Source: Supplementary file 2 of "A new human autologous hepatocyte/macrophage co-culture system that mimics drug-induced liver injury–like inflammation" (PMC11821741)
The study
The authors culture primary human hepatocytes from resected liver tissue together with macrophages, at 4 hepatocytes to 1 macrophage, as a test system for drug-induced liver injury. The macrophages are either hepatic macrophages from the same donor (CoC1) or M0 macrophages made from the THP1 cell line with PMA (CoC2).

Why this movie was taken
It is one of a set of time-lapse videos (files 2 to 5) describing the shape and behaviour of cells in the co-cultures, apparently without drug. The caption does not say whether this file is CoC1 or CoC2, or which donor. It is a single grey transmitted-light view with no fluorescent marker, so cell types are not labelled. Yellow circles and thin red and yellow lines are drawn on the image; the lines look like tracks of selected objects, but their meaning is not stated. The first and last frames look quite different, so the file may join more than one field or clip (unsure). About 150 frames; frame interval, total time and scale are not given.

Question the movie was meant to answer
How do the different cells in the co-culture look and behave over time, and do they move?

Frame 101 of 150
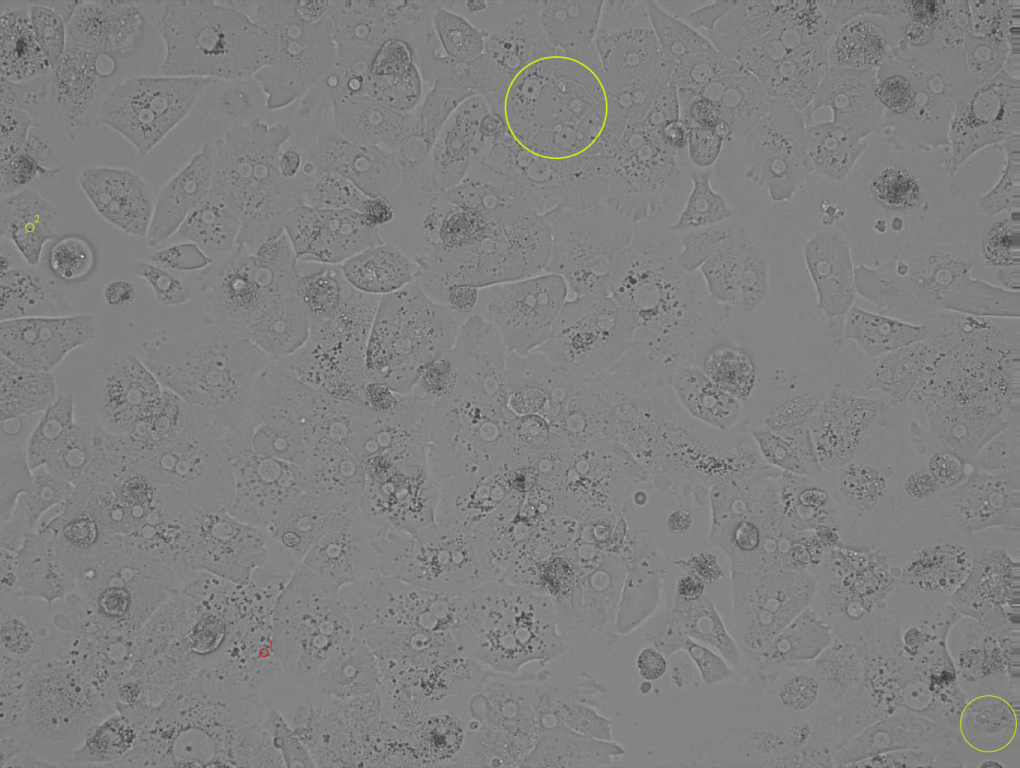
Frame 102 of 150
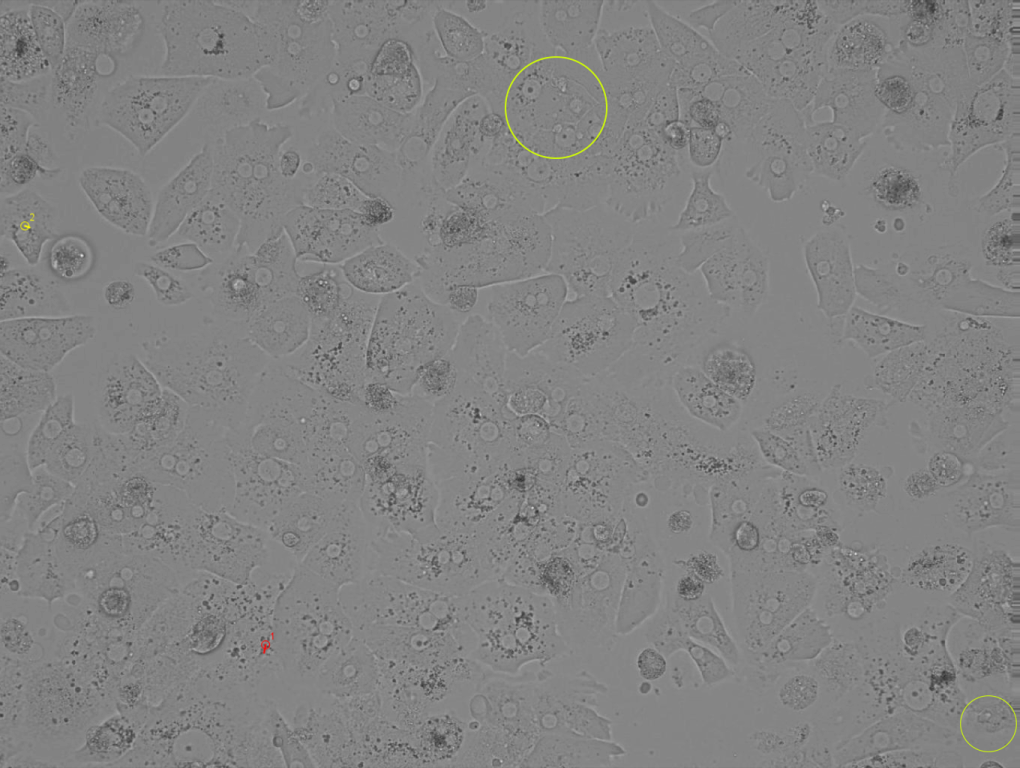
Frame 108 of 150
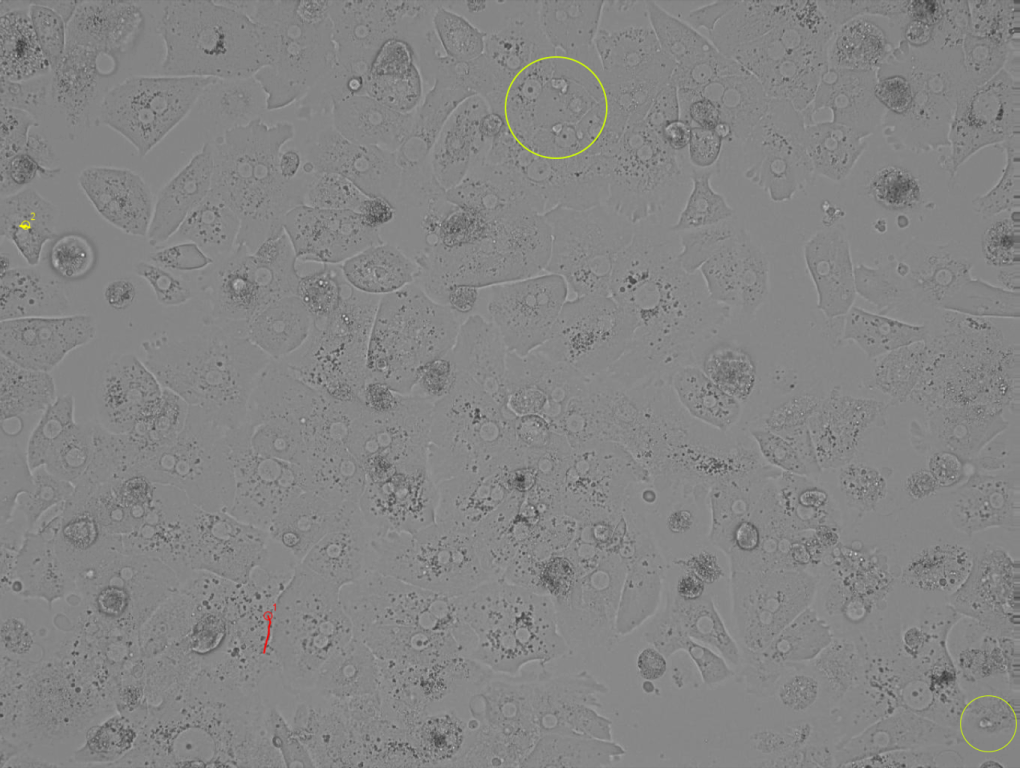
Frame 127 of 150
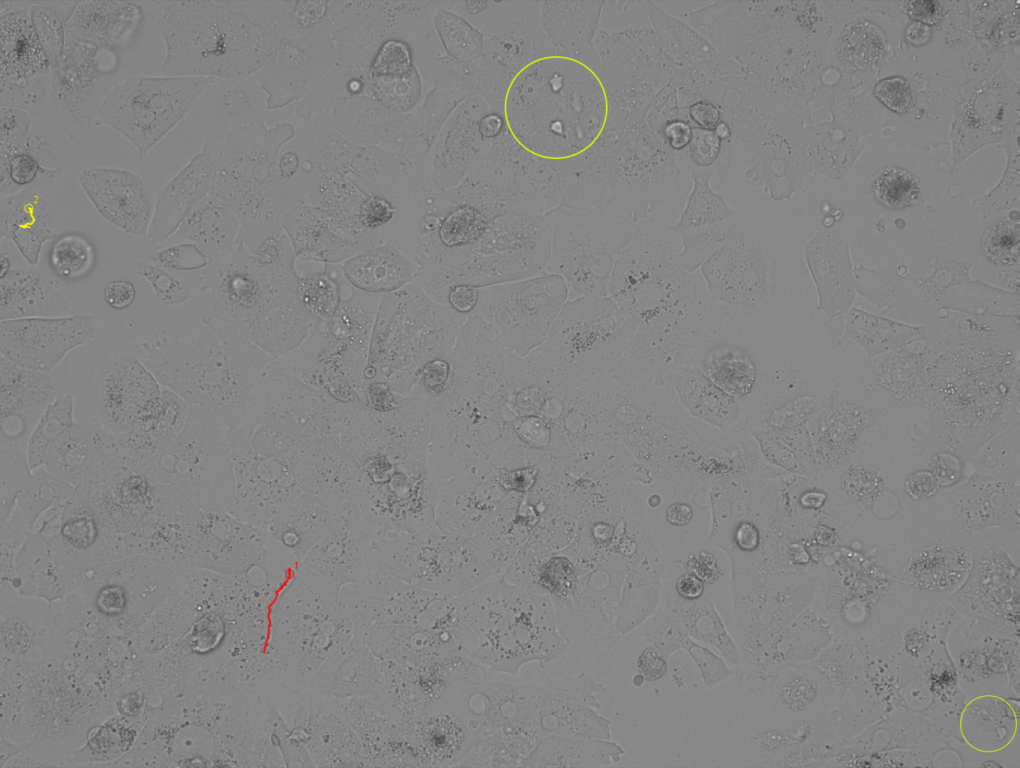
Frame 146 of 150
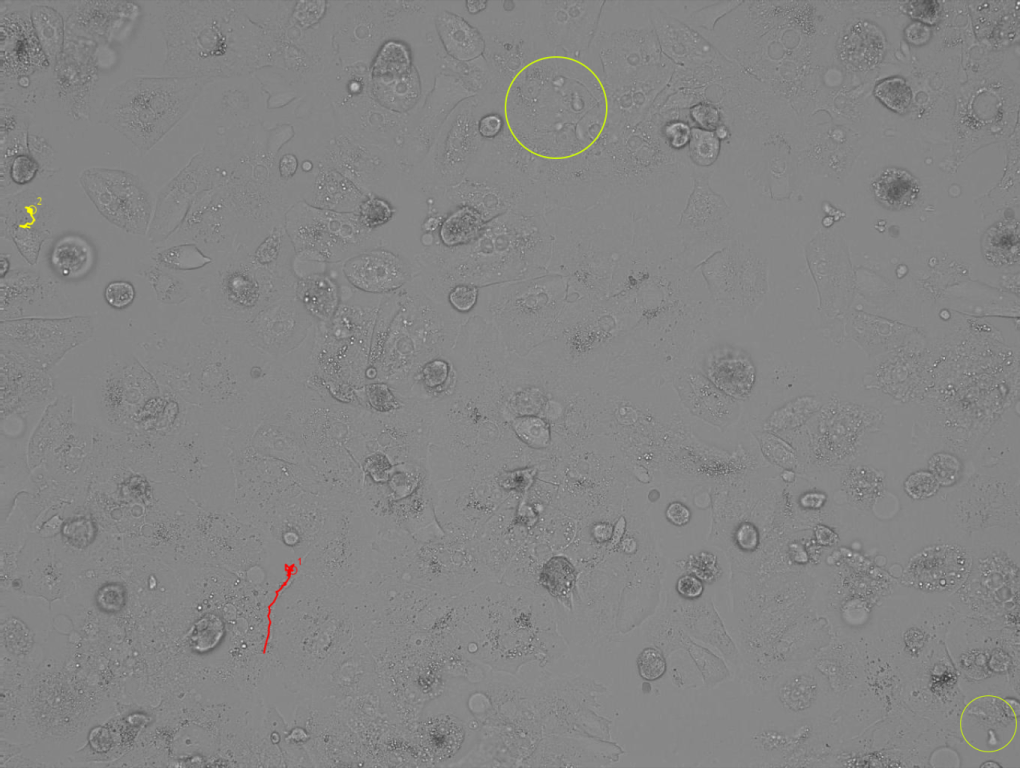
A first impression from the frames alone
Target follows a hepatocyte border for about six nuclear diameters, then stalls just short of a small round body. Seen: the track is nearly one-way, bends with the border, and becomes confined after about frame 124, close to a round body that it does not visibly reach. Inference: the groove between hepatocytes may act as a guide, and the stop may be a local encounter, a barrier or a chemotactic endpoint. Organelle transport and tracking error remain possible.

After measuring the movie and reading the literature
Small cell creeps along a liver-cell edge, stops
In a human liver co-culture, one drawn marker for a faint moving object, probably a macrophage, runs about five nucleus widths close to one liver cell's edge and then stays put near a corner, but the authors already describe such crawling, and the stop is seen only in the drawn marker, during a change of focus.

What could not be shown comes first. For this single track (1 of 1, with 1 stop), local shift-and-rotate tests do not support border-following (p = 0.13 and 0.24), and no object is distinguishable under the ring during the stop. Identity and depth cannot be tested in an unlabelled, single-plane movie.

Supplementary file 2 joins three clips of human hepatocytes cultured with hepatic macrophages from donor D13; the legend calls the lines macrophage tracking.

The run itself is there. The ring travels 100 px by path and 88 px net in frames 101-124, about five hepatocyte nuclear diameters, almost one-way. By eye it keeps just inside the right border of a granule-rich hepatocyte and turns where that border turns. A faint object probably lies beneath. With the drawing masked, pixel change is greatest at the right moment (0 of 400 time shuffles as high). This survives wider masks (p 0.002 or lower), but shrinks to a fifth to a third, with about half the frames above their position's mean. The signal is no stronger than nearby granule traffic.

From frame 124 the ring stays within 8 x 11 px, about one body width from a round body it never meets, near a corner where borders join. Focus shifts over the same frames, turning granules from dark to bright. The jitter could be a pausing cell or a marker on a target lost to view.

Elsewhere, long crawls appear in 4 of 5 other movies viewed. A slow-down beside a round cell appears in 1, where the cell then left. That favours ordinary pausing over a chemotactic end point. Border-following was found in 0 of 3 tracks tested there, and 2 of 6 in this file before correction. A second pale body moves the same way inside the border in frames 131-141, so transport within the hepatocyte stays open.

The paper already states that a migratory macrophage type crawls under and between neighbouring hepatocytes. Figs 1, 2 and 7 show no tracks; the Fig. S3 image could not be opened. A 2026 study of rat hepatocyte cultures describes small motile cells that run along cell contacts and stop at a lumen between three hepatocytes: the same sequence, better resolved.

My conclusion: probably one crawling macrophage (about 60%), ordinary for this culture. Guidance by the groove and a meaningful stop remain unproven.

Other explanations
1. Organelle or granule transport within the hepatocyte (about 20%). For: track lies on the granule-rich side, no cell outline is seen, and a second pale body moves the same way on that side. Against: the authors label such lines macrophage tracking; about 88 px directed over 23 frames is several nuclear diameters (inference, no time scale given).
2. Tracking error or border/granule mis-clicks (about 15%). For: ring passes over a pre-existing dark granule near (281,587) at frames 116-117; signal weakens with wider masks. Against: timing test still p 0.002 or lower.
3. Drifting debris or flow (about 5%). Against: no stage drift; other bright movers show no common direction by eye.
For the stop: (a) real pause near a corner and (b) target lost as focus shifted, with click jitter, about 45% each; (c) contact or chemotactic end point at the round body about 10%, since the gap stays about one body width. The one comparable case, in file 4, slowed and then left, which fits ordinary pausing better than an end point.

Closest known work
PMC11821741 (source; passages opened; supplement): same crawling between and under hepatocytes; gives no border test and no account of stopping.
PMC13511627 (passages opened; Cells, 2026), nearest outside paper: small, highly motile telocyte-like cells in rat hepatocyte cultures move along cell-cell contacts and beneath hepatocytes, alternating with stationary exploring phases; one stops on reaching the lumen formed by three neighbouring hepatocytes. Same: border run, then confined phase near a corner. Differs: rat, another proposed cell type, cell body resolved. It offers another identity for this target. Left as new: only the human co-culture setting, in one faint track.
PMC8121105 (passages opened): T cells crawl on brain endothelium and cross at tricellular junctions. Differs: other cells, flow, crossing documented.
PMC8167051 (search result only, not opened): neutrophils meet focal adhesions as obstacles beneath endothelium.

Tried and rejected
Border tests (two filters, local shift and rotation): not significant for target 1, and 0 of 3 in files 3, 4, 7; the filter catches only bright, thin borders and overlay hides part of this one, so I do not read this as absence. Ring-tail activity as proof of a stalled object: not above background. Shifted-path control: 16% as active as the ring. Wider overlay masks: timing effect survives but shrinks to a fifth to a third. Kymograph: only a weak streak follows the ring; the stronger one is another body. Automatic following of that second body failed before frame 130 and after 141, so only frames 131-141 are used. Ring-finding in file 7 failed (median step 0); no speeds quoted. Fig. S3 image not viewable.

